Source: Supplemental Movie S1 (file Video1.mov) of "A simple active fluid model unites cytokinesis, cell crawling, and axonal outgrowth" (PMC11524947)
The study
The authors gather published movies of dividing cells, crawling cells, migrating neurons and growing axons, measure how material moves inside them, and fit the measurements with a physical model of force, viscosity and adhesion.

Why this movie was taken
It places two reprocessed movies from other labs side by side. Left: an unconstrained (labelled "uncompressed") wild-type C. elegans embryo in its first cell division, expressing non-muscle myosin II-GFP (label NMY-2; white), with a clock in seconds reading 135 to 245. Right: a Walker carcinoma cell expressing GFP-tagged myosin II regulatory light chain, migrating in a BSA-coated channel and shown in the reference frame of the cell; transmitted light above, myosin fluorescence (white) below. No clock is printed for the right side. Under each is a kymograph with inverted contrast (myosin dark), position across and time running down; it looks the same in the first and last frames. Kymograph scale bars 10 µm; arrows 1 min.

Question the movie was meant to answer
How is myosin distributed and how does it move along the long axis of each cell, and how do the two cells compare?

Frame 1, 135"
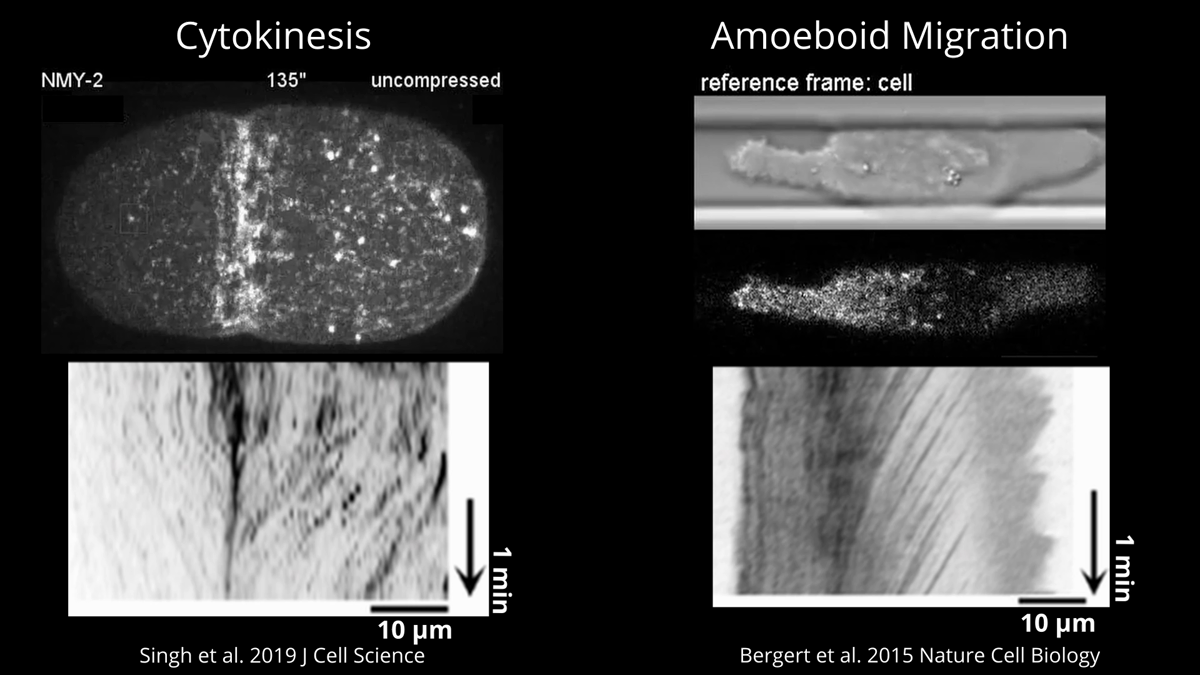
Both cells are driven by an actomyosin cortex, a thin actin network under the membrane that non-muscle myosin II contracts. Where contractility is uneven, cortex tends to flow toward the more contractile region. In the zygote, spindle signals activate RhoA at the equator (known from other work), building a contractile ring; in the Walker cell, known to migrate with very low adhesion, rearward cortical flow rubs against the channel walls and pushes the cell forward. The movie asks whether these are comparable convergent flows, one ending at an equator and the other at a rear.

At 135 s the embryo is starting to furrow: NMY-2 has gathered into a broad, still patchy equatorial band, and the surface is only slightly indented at its two ends. NMY-2 foci are denser in the larger half, probably the anterior, which normally keeps more cortical myosin. The Walker cell is already polarized, with myosin concentrated in its narrow rear and mid-body and only weak, diffuse signal in the smooth front, probably a bleb.

The kymographs summarize whole recordings: NMY-2 tracks converge on the equator from both sides, more conspicuously from the myosin-rich half, whereas the Walker cell's tracks run rearward from behind the front into the myosin-rich body.

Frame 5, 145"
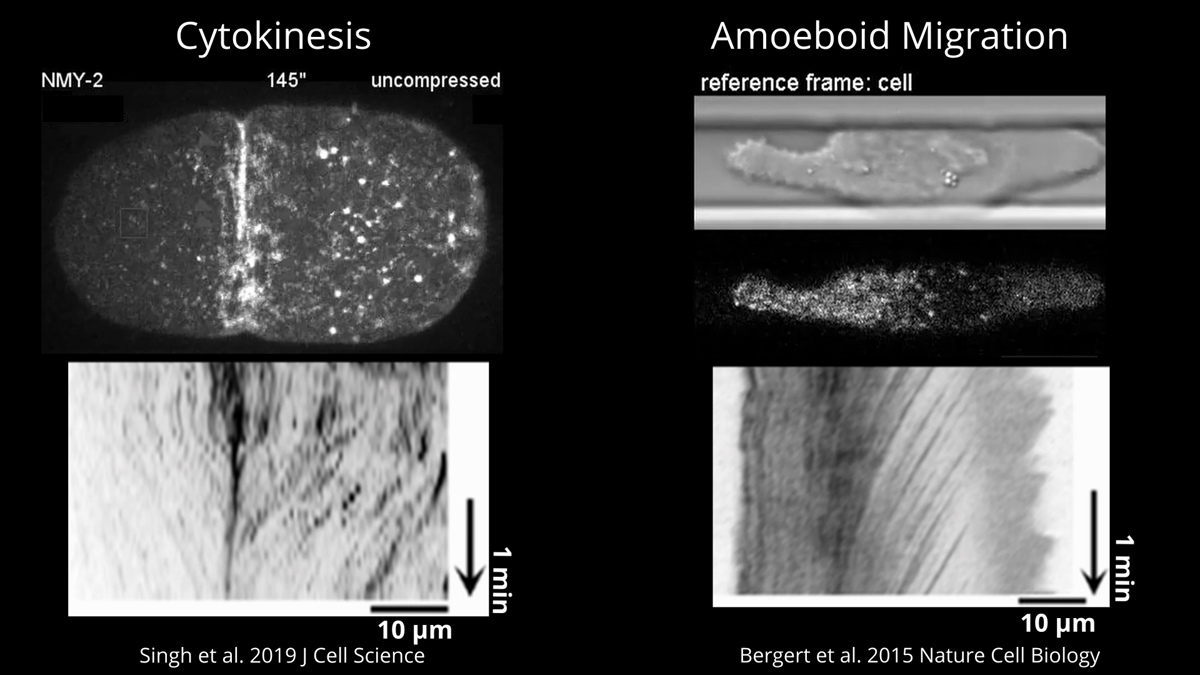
The zygote is compacting its equatorial myosin into a contractile ring, but not evenly around the circumference. In 10 s, NMY-2 on one side of the embryo has gathered from the patchy band into a thin, continuous line that reaches about halfway across the visible surface, and the notch at that end has sharpened. The opposite side is still broad and clumpy. Faint strands beside the line run parallel to it, as expected if converging flow compresses the cortex and turns its filaments along the equator, which has been measured in other work on this embryo. Part of the narrowing may come from the surface folding inward there, stacking cortex in the line of sight. C. elegans zygotes often furrow from one side first, so this lead may be the start of lopsided ingression.

The Walker cell keeps its polarity: myosin stays concentrated in the rear and mid-body and diffuse in the front, consistent with a sustained gradient rather than one that collapses into a ring.

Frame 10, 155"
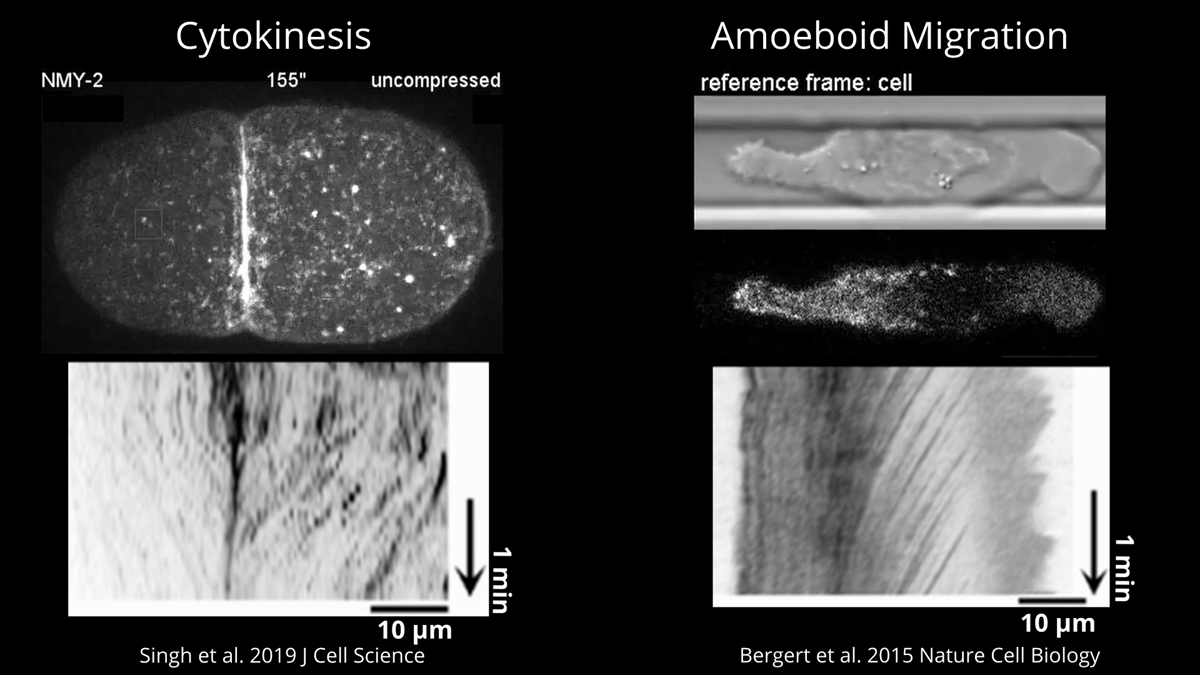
The zygote has closed the gap in its ring: the lagging side has caught up, and NMY-2 now forms a nearly continuous line across the visible equator. That side was still clumpy at 150 s, so its final compaction took about 5 s. Convergent flow, local contraction and inward folding could all contribute. NMY-2 foci beside the line have thinned, as expected if they were swept in, though some may have disassembled. Both notches remain shallow, so ring assembly is running ahead of ingression. The one-sided lead was brief in myosin compaction; whether ingression becomes lopsided is still open.

The Walker cell has put out a new rounded bulge at its front, with a constriction behind it. Its diffuse, weak myosin fits a bleb, probably cytoplasm driven by pressure from the contractile rear into membrane with little cortex. The kymograph's scalloped front suggests such protrusions recur, while myosin stays concentrated in the rear and mid-body.

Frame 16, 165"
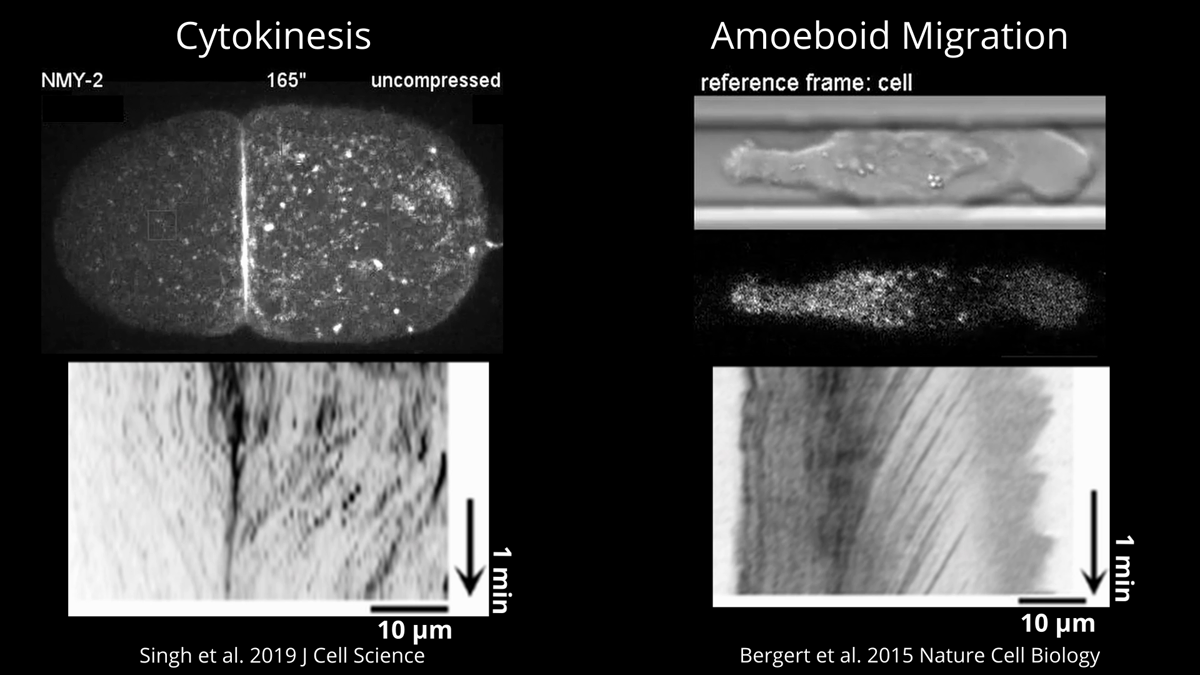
The zygote's ring has now become a narrow, single line of NMY-2 across the visible equator, and the clumps that still flanked its lagging side have largely cleared. Cortical flow probably kept feeding them in, although local disassembly would look similar. Both notches remain shallow, so the ring is still tightening more visibly than the furrow is deepening, and no side has clearly taken the lead in ingression.

At the probable anterior pole, a new NMY-2 cluster appears by 160 s and is denser by 165 s, so it likely reflects local recruitment or compaction, though cortex rotating into view could contribute. The pole has drawn back slightly, leaving a thin strand pointing outward. This may be a membrane tether to the eggshell layers or a polar body, stretched as the cell changes shape.

The Walker cell's front bulge persists but has retreated slightly in the cell frame, consistent with a pause between protrusions. Its signal stays diffuse, and myosin remains concentrated behind.

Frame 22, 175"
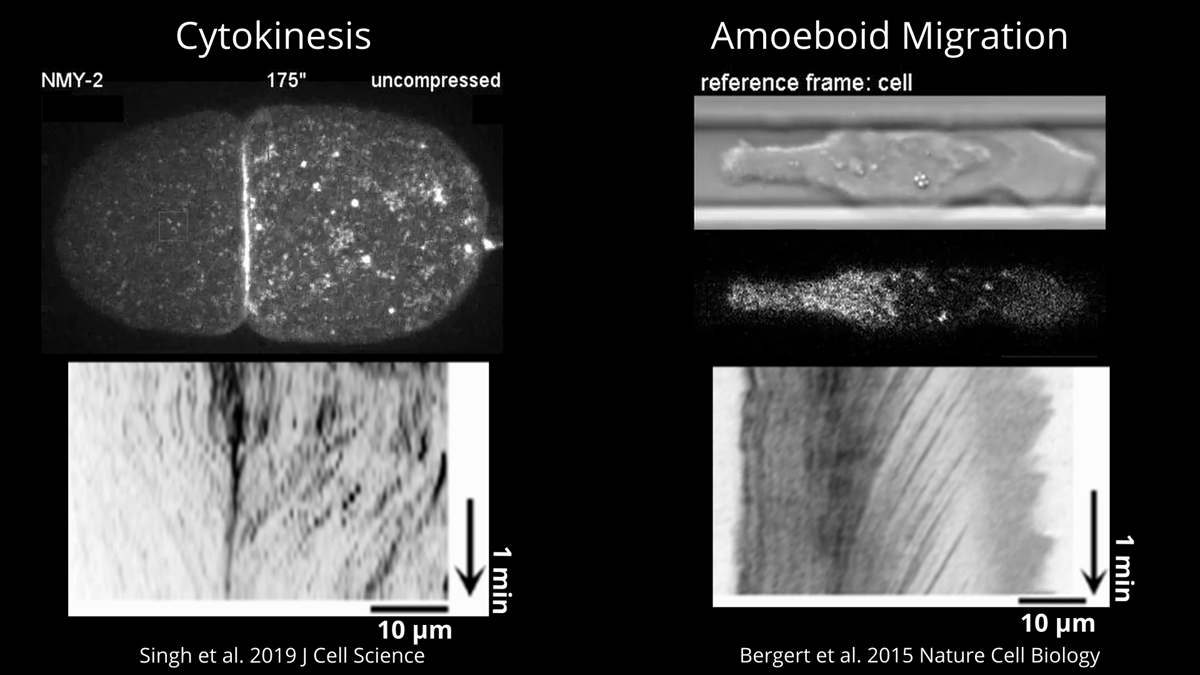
The zygote's cortex is still feeding its ring, and now individual foci show it: several bright NMY-2 foci in the probable anterior half shift about 1 to 2 µm toward the equator in 10 s, matching the slanted kymograph tracks, and the dimmer posterior cortex converges at a similar speed. The ring stays narrow and ingression advances little. The cluster near the anterior pole tightens into a compact, bright core by 175 s, as expected if local RhoA-driven contraction gathers cortex there. At the pole, the base of the strand has swollen into a small, very bright NMY-2 body lying against the outside of the cell, perhaps a polar body or cortex pinched off around it.

The Walker cell moves cortex rearward in its own frame while its front changes shape. Behind the protrusion, a myosin focus brightens and shifts back about 2.5 µm, and marks on the channel wall slide back by the same distance. So this cortex is nearly still against the channel while the cell advances over it. A granule cluster moves back slightly less. The rounded bulge stretches into a tapered front with a deepening indentation on one side. Another focus emerges near its base, probably where actomyosin is reassembling.

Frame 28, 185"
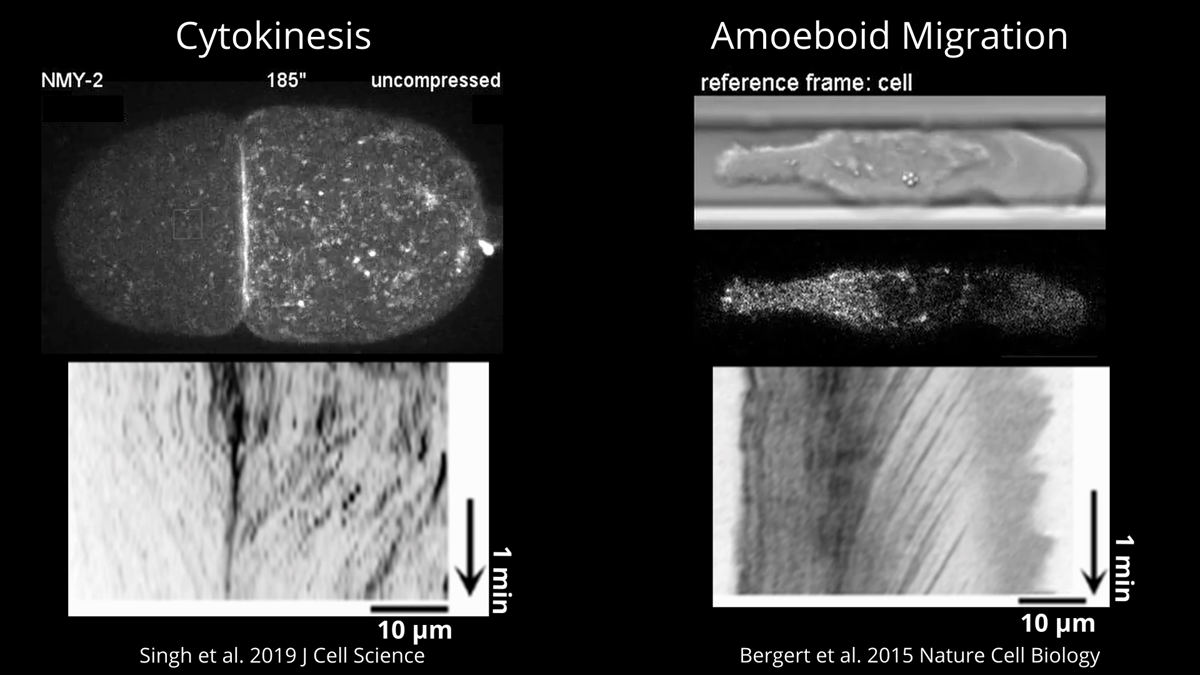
The zygote keeps its ring narrow but carries less NMY-2 in the image: the equatorial line thins and dims, most clearly on its lagging side, and many foci nearer the equator are smaller and dimmer by 185 s. Both halves of the embryo keep their average brightness, so bleaching is unlikely; myosin unloading, or the ring sinking out of focus, fits better. The cluster near the anterior pole loosens and fades slowly while drifting about 1 µm equatorward, so flow continues as that contraction relaxes. The notches scarcely deepen.

The Walker cell fills its tapered front into a smooth, blunt lobe, with a curved boundary behind it that may be the old cortex left as membrane bulged forward. The lobe's diffuse myosin again suggests a bleb. Meanwhile the myosin focus under the mid-body slides about 2.5 µm rearward, in step with the channel wall, while the granule cluster moves about 1.5 µm. The interior is therefore carried forward past cortex that is held by the channel, with only loose coupling between them. The focus near the lobe's base also moves back and gives way to a faint transverse band, possibly new cortex assembling at the neck.

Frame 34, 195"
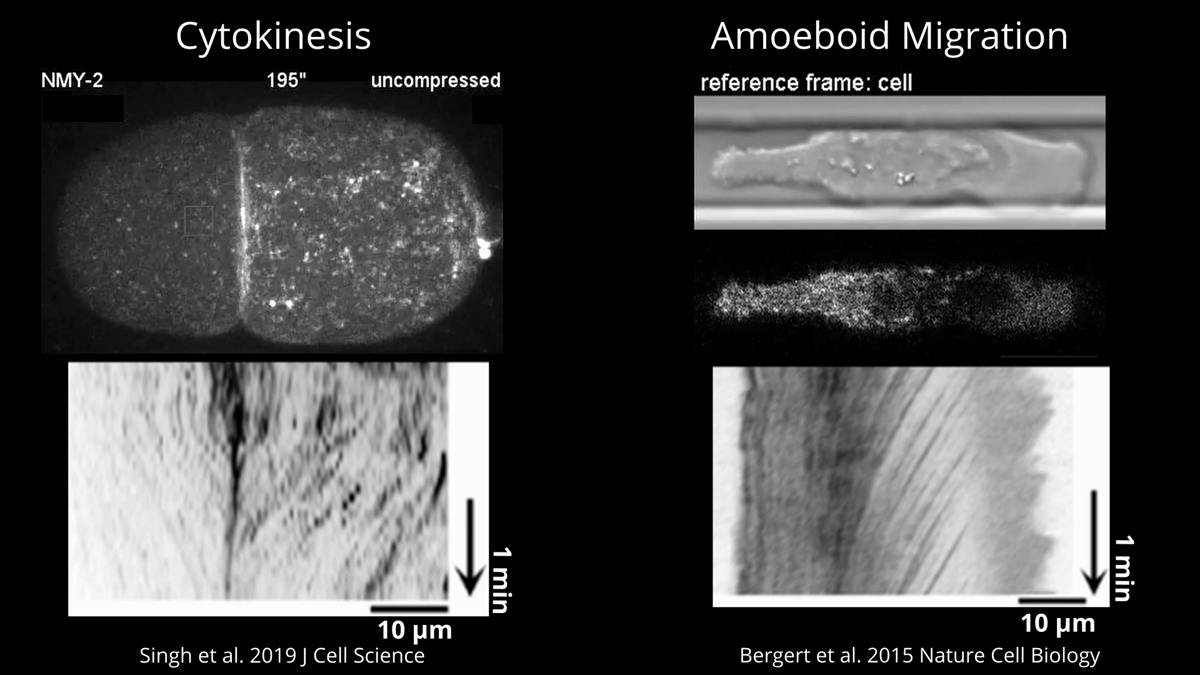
The zygote gathers myosin again in its probable anterior cortex: NMY-2 grows denser along one flank, in several separate foci rather than one cluster, and thins slightly on the opposite flank near the pole. The total near the pole barely changes, so contraction drawing cortex together could explain this as well as renewed RhoA-driven recruitment. The pole's margin also brightens. Two bright foci near the lagging side of the ring move about 1.5 µm equatorward in 10 s, so flow persists. The equatorial line becomes dimmer and more ragged, with patches beside it on the anterior side; newly arriving cortex may be piling up there as the ring sinks below the focal plane, but unloading of myosin is also possible. The notches scarcely deepen. Outside the anterior pole, a second round, very bright NMY-2 body appears beside the first by 195 s. It may be a polar body moving into view or cortex squeezed out at the pole.

The Walker cell pauses at its front: the smooth lobe becomes squarer, indents along one side and retreats slightly. Its myosin stays diffuse, with a depleted zone behind it, while the granules creep rearward by less than 1 µm and myosin remains concentrated in the rear.

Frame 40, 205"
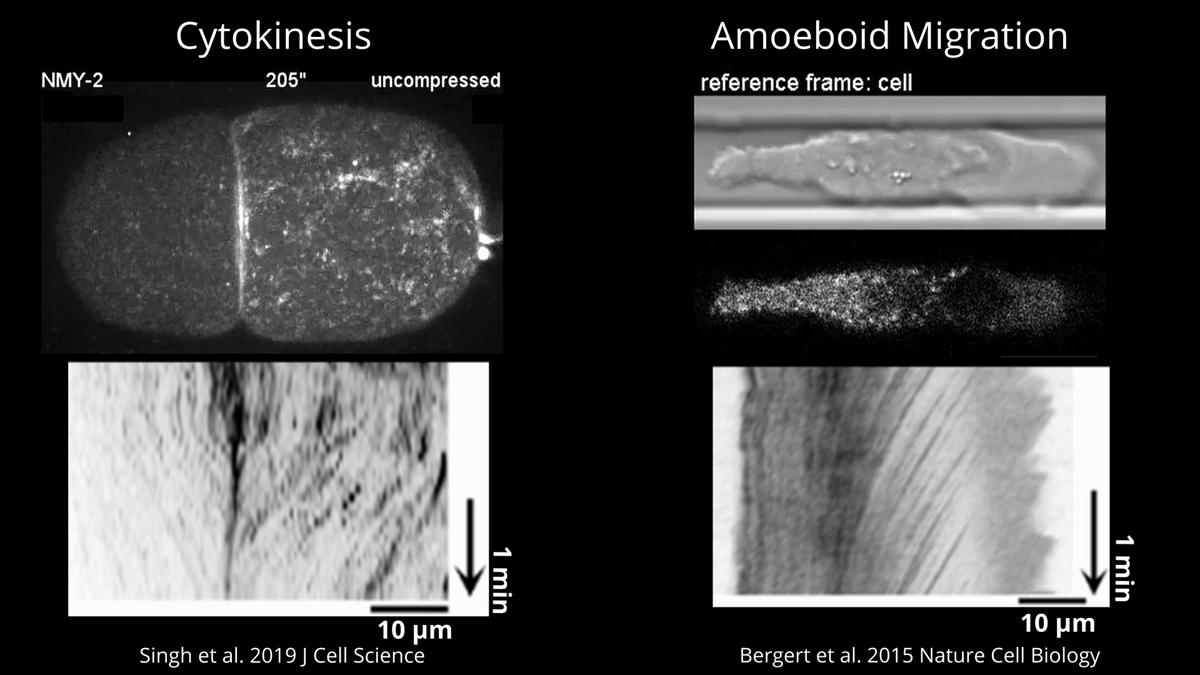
The zygote is remodelling myosin as it carries it, so cortical flow does not simply deliver every focus intact to the ring. The two bright NMY-2 foci near the lagging side spread into a dim streak by 200 s, and by 205 s only a faint, loose patch is left there, still microns from the equator. Disassembly is likely, consistent with the roughly 30 s lifetime measured for such foci in this embryo [PMC6803361], although they could partly have left the focal plane. Nearer the anterior pole, scattered foci join into a strand along the long axis that drifts roughly 1 µm equatorward between 200 and 205 s, probably cortex drawn together by local contraction. The ring regains a tidier, narrow line and stops dimming, making net unloading less likely than at 195 s, and the posterior foci fade. Ingression still advances little.

The Walker cell resumes protruding: its squared front fills into a rounded, slanted lobe with diffuse myosin. Behind the depleted zone, myosin foci now line one margin, probably new cortex assembling and entering rearward flow. Granules creep back less than 1 µm, while the rear tapers, perhaps squeezed by contraction there.

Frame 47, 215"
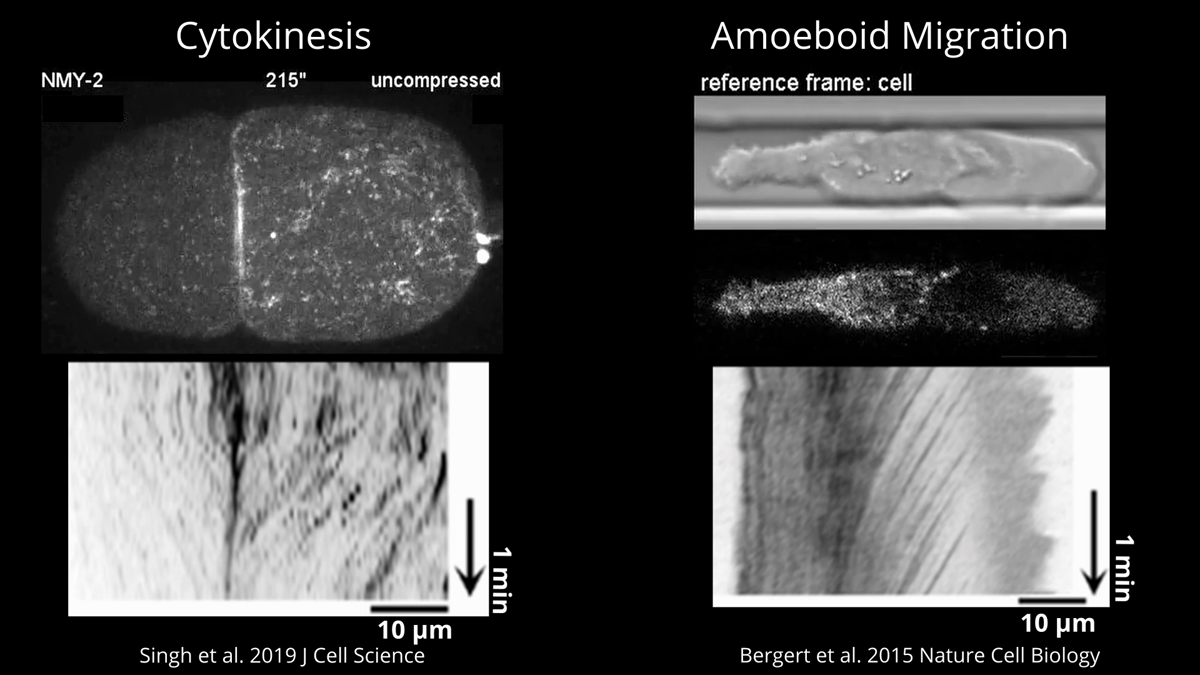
The zygote is ending its second anterior pulse: the NMY-2 strand loosens by 210 s and by 215 s has broken into small, dim foci along an oblique trail toward the equator, while the anterior pole's margin also dims. That is consistent with local disassembly rather than bulk delivery to the ring, though clusters in the rest of the anterior half persist. Cortical flow has not stopped, because a compact focus near the equator still moves just under 1 µm toward it between 210 and 215 s. The ring stays a narrow line but fades toward its lagging end, from unloading or from sinking out of focus. The notches remain shallow.

The Walker cell extends its lobe into a rounded tip, and diffuse myosin reaches about 4 µm farther forward, probably as cytoplasm fills the bleb. Behind it, margin foci shift rearward by 1 to 2 µm, and a new focus appears on the opposite margin near the lobe's base, suggesting that cortex is now assembling on both sides. The granules barely move, again fitting loose coupling to the cortex.

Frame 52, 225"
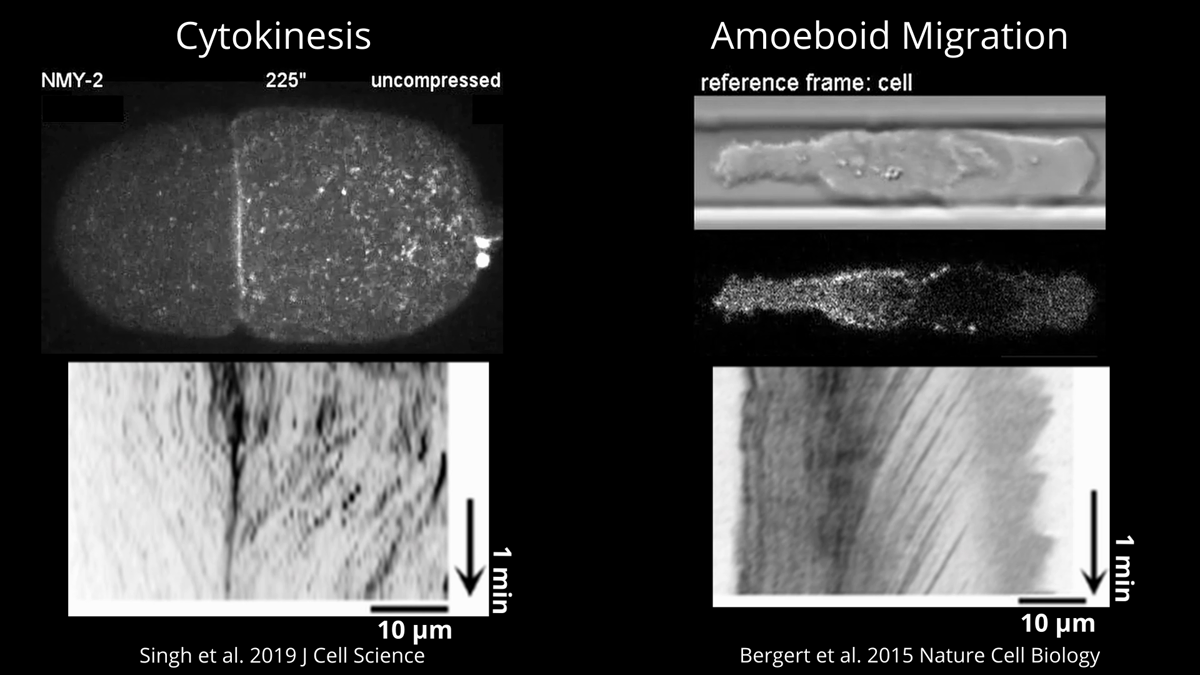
The zygote appears to be starting a third round of myosin assembly, about 30 s after the second, in line with the roughly 30 s contractile pulses known from this embryo [PMC5354522]. The oblique NMY-2 trail is still traceable at 220 s but gone by 225 s, when brighter, compact foci dot the cortex nearer the anterior pole. The focus approaching the ring moves slightly closer by 220 s, then fades to a faint spot by 225 s while still about 2 µm away, again favouring turnover en route, though it may have left focus. The ring stays narrow but dims further, from unloading or sinking, with little ingression.

The Walker cell broadens its tapered tip into a squared front with little net advance. A granule appears inside the lobe, probably carried in with cytoplasm. Cortex behind keeps flowing rearward in the cell frame: the opposite-margin focus moves about 1.5 µm, as far as the channel wall does, a second follows the same margin behind it, and interior granules drift only about 1 µm. Myosin along the mid-body margin joins into a nearly continuous line, as expected if cortex gathers there, while the zone ahead remains depleted.

